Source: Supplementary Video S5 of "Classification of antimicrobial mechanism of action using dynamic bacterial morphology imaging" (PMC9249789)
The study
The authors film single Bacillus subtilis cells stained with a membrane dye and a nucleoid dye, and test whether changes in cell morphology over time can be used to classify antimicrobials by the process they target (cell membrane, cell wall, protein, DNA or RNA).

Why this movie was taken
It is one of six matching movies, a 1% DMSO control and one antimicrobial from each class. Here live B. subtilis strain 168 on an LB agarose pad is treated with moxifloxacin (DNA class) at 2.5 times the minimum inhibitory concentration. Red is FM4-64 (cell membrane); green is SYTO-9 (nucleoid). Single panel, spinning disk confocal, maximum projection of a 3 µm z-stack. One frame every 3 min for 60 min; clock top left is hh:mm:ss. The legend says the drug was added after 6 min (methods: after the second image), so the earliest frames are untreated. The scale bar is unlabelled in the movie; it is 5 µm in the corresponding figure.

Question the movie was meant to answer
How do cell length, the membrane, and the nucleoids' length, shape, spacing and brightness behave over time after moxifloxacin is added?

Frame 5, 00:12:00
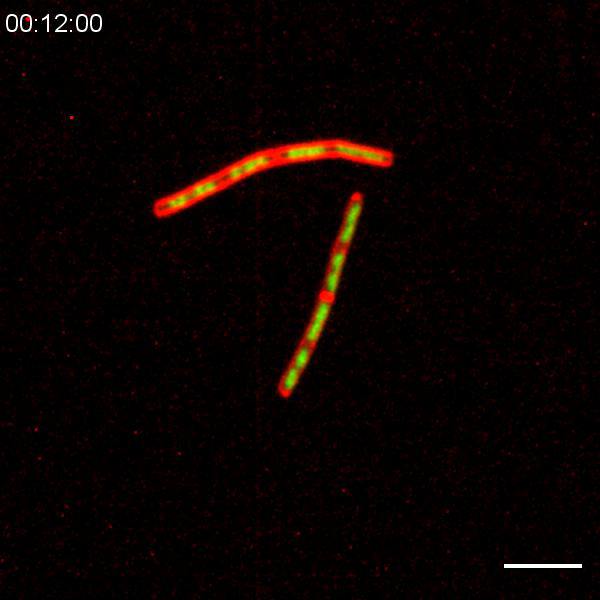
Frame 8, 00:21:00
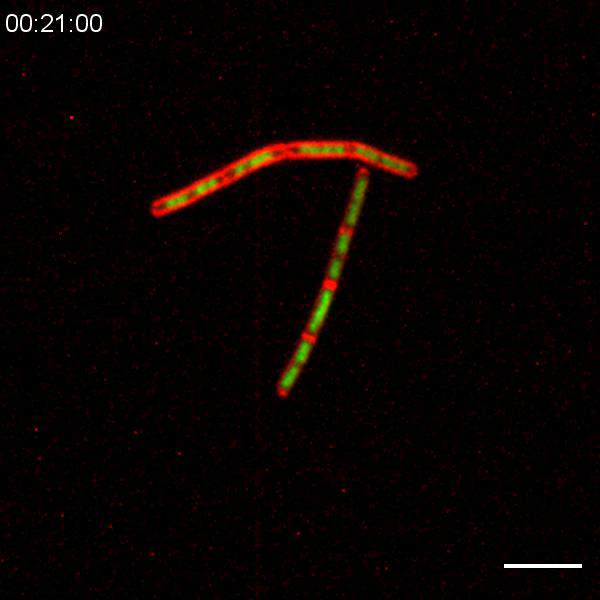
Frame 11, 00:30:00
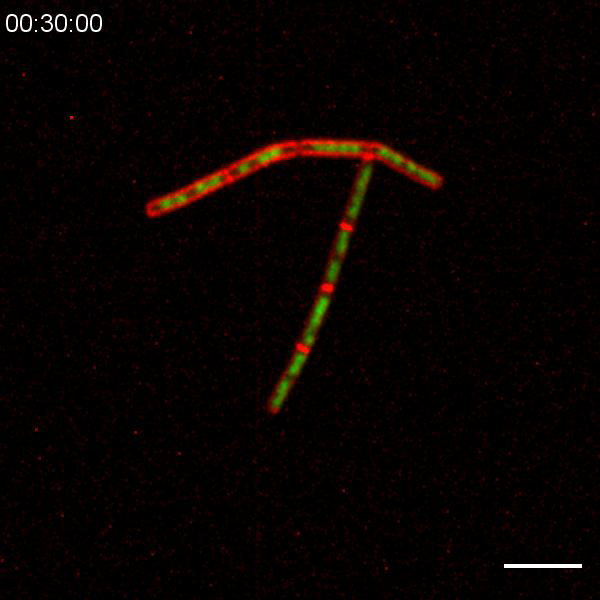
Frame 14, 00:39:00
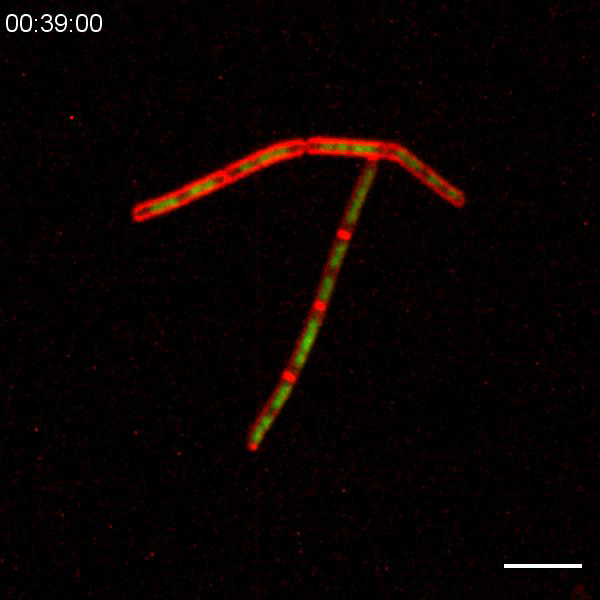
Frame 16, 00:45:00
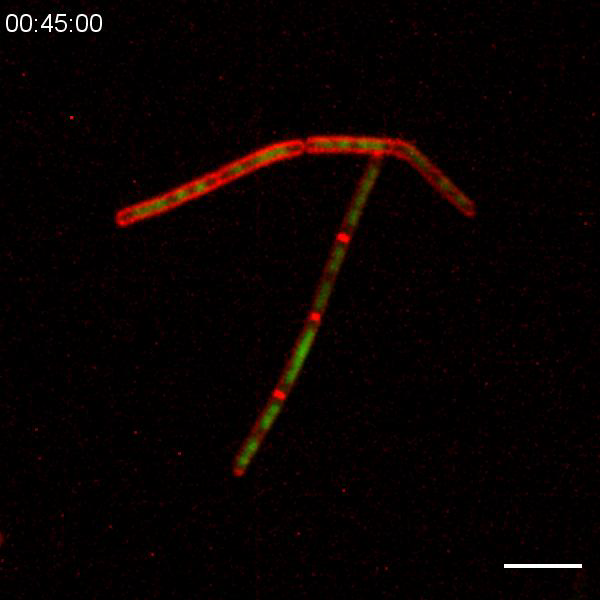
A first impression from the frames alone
Sister compartments keep opposite nucleoid states, and the pattern repeats in the same direction along the chain, not mirrored about the central septum. Frames: compartments 2 and 4 come from nucleoids that look two-lobed near 12 min, and they keep paired masses to 60 min. Compartments 1 and 3 keep one elongated mass, apart from shallow notches and brief lobing at 51 min. Compartments 1 and 4 carry the chain's outer poles, while 2 and 3 flank the central septum, so the paired state occurs once beside an outer pole and once beside the central septum. Pole age alone therefore does not explain it. Established: quinolones trap gyrase and topoisomerase IV on DNA, so replication or unlinking stage at dosing could matter. Inference: sister chromosomes in one cell met the drug at different stages of unlinking, and that set their fate. There are only two sister pairs, so chance is possible.

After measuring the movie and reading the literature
Sister bacteria split their DNA unevenly under moxifloxacin
In one chain of Bacillus treated with a DNA-targeting antibiotic, one compartment of each of the two sister pairs splits its DNA into two masses while the other keeps one long mass to the end of the hour, but the second chain in the film does not repeat this cleanly and does not show the same order.

What fails should come first. Visible DNA shape before the drug did not predict which compartments would split. The order along the chain did not repeat in the second chain. Replication stage could not be tested, and the counts are too small to show that the drug is responsible.

What stands is the observation. The lower chain becomes four compartments, each inheriting one of the original nucleoids. From about 18 min, compartments 2 and 4 show a balanced gap in their DNA in 14 of 14 scored frames each, and compartments 1 and 3 in none. Changing the smoothing and the mass limit barely alters this. The measurable compartments have similar lengths. So 2 of 2 sister pairs in this chain hold opposite states. Compartment 1 is lobed rather than smooth, and compartment 3 dips briefly at 51 min.

The reader's "two-lobed near 12 min" is after dosing, since the drug followed the second image. In the two untreated frames all four nucleoids are similar, and at time zero the deeper notches belong to the later single ones. The split begins at 9 min and flickers once.

The upper chain narrows the claim. There the balanced gaps are found in 7, 2, 5 and 9 of 9 frames from left to right, with fragments re-clustering and one unequal small piece. Uneven separation repeats, but stable opposite states do not, making 2 of 4 pairs for the movie. The order there is nearer to mirrored, so the same-direction pattern below is best read as chance.

In DMSO, none of 3 scorable pairs holds lasting opposite states: two pairs are both gapped, and one bright, perhaps saturated pair is mostly ungapped in both. Two of four against none of three does not separate drug from no drug, and the DMSO cells began further along their cycle.

The source paper already plots one of the two pairs: the moxifloxacin heatmap in Figure 3 is compartments 3 and 4. The authors do not comment on the sister contrast but write that nucleoid separation was "poorly controlled" under DNA-class drugs. Figure 1 and Fig. S2 add no sister data. Unsegregated nucleoids and variable chromosome number after DNA damage are known in B. subtilis. Seven searches found no paper scoring sister pairs this way, which is weak evidence.

My view: a clear single-chain example of a known segregation defect. Unequal replication or unlinking progress is a reasonable but untested cause. Many chains with origin, terminus and replisome labels, matched to DMSO by stage, would decide it.

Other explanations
1. Chance within a general segregation defect, no stage rule (about 30%). For: two clean pairs only; upper-chain states shift, A from valley 0.20 (36 min) to 0.42 (57 min), C from 0.67 to 0.25 (33 to 57 min). Against: lower-chain states last over 40 min.

2. Normal sister asynchrony, not due to drug (about 25%). For: DMSO bottom-right compartments rarely show a balanced gap (3 and 1 of 15 frames), so an ungapped compartment is not unique to the drug; and the counts do not separate drug from DMSO. That cell is bright and may be display-saturated, which can fill gaps. Against: no DMSO pair holds opposite states. Caveat: DMSO cells began at a more advanced stage, so they are not matched.

3. Pole-age rule. The lower-chain order contradicts a simple outer-pole rule, but in the upper chain both outer compartments are gapped more often (7 and 9 of 9 frames against 2 and 5, balanced criterion). Two chains pull in different directions; ancestry is unknown. Not decided.

4. Artefact of focus, bleaching, saturation or overlap (about 5%). Against: maximum projection, ratios within a compartment, split and single compartments side by side, stable to smoothing. Overlap affects only compartment 1 at the contact.

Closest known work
Nearest: PMC9249789, the source paper (opened). Same: plots this very cell in Fig. 3 and states poorly controlled nucleoid separation. Differs: no sister comparison. Left as new: the second pair (1 and 2) and the explicit sister contrast in one chain.

PMC7547420 (El Najjar & Graumann 2020; passages opened). Same: B. subtilis origin and chromosome numbers vary widely between cells; after mitomycin C 80% of cells over 5 µm hold an elongated, unsegregated nucleoid. Differs: population snapshot, another drug, and the passages read score no sister pairs.

PMC10410211 (Butler et al. 2023; passages opened). Same: time-lapse of variable nucleoid length under ciprofloxacin. Differs: E. coli filaments; the passages read score no sister compartments.

PMC11077951 (search abstract only): fluoroquinolone persistence depends on chromosome number in E. coli. Outcome is survival, not nucleoid shape.

PMC3919155 (title and abstract opening only): interlinked sister chromosomes in B. subtilis without condensin; no drug.

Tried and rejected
Shape at dosing as predictor: rejected in this chain (frames 1-2).

Same order in the upper chain: by eye single-split-single-split from the left. Rejected: frames 12-20 with a balanced gap are A 7/9, B 2/9, C 5/9, D 9/9, nearer mirrored than repeated. If a 15% piece counts, B rises to 6/9, so the A/B contrast depends on the criterion. Upper-chain septa were placed partly by hand from dim membrane signal.

Unequal growth or late septation: not supported; lengths are similar and septa appear near 15 min in both daughters.

Brightness as a marker: rejected, pair 3/4 only.

Drug specificity from counts: not established.

Control tracing: the DMSO top-chain path jumps to a neighbour in some frames, and in frames 18-21 new septa shift the compartments, so only frames 7-17 of its first two compartments were counted. The DMSO bottom-chain compartment cuts were placed at minima in the DNA signal, not at seen septa. Ampicillin, chloramphenicol and rifampin movies were looked at, not scored.

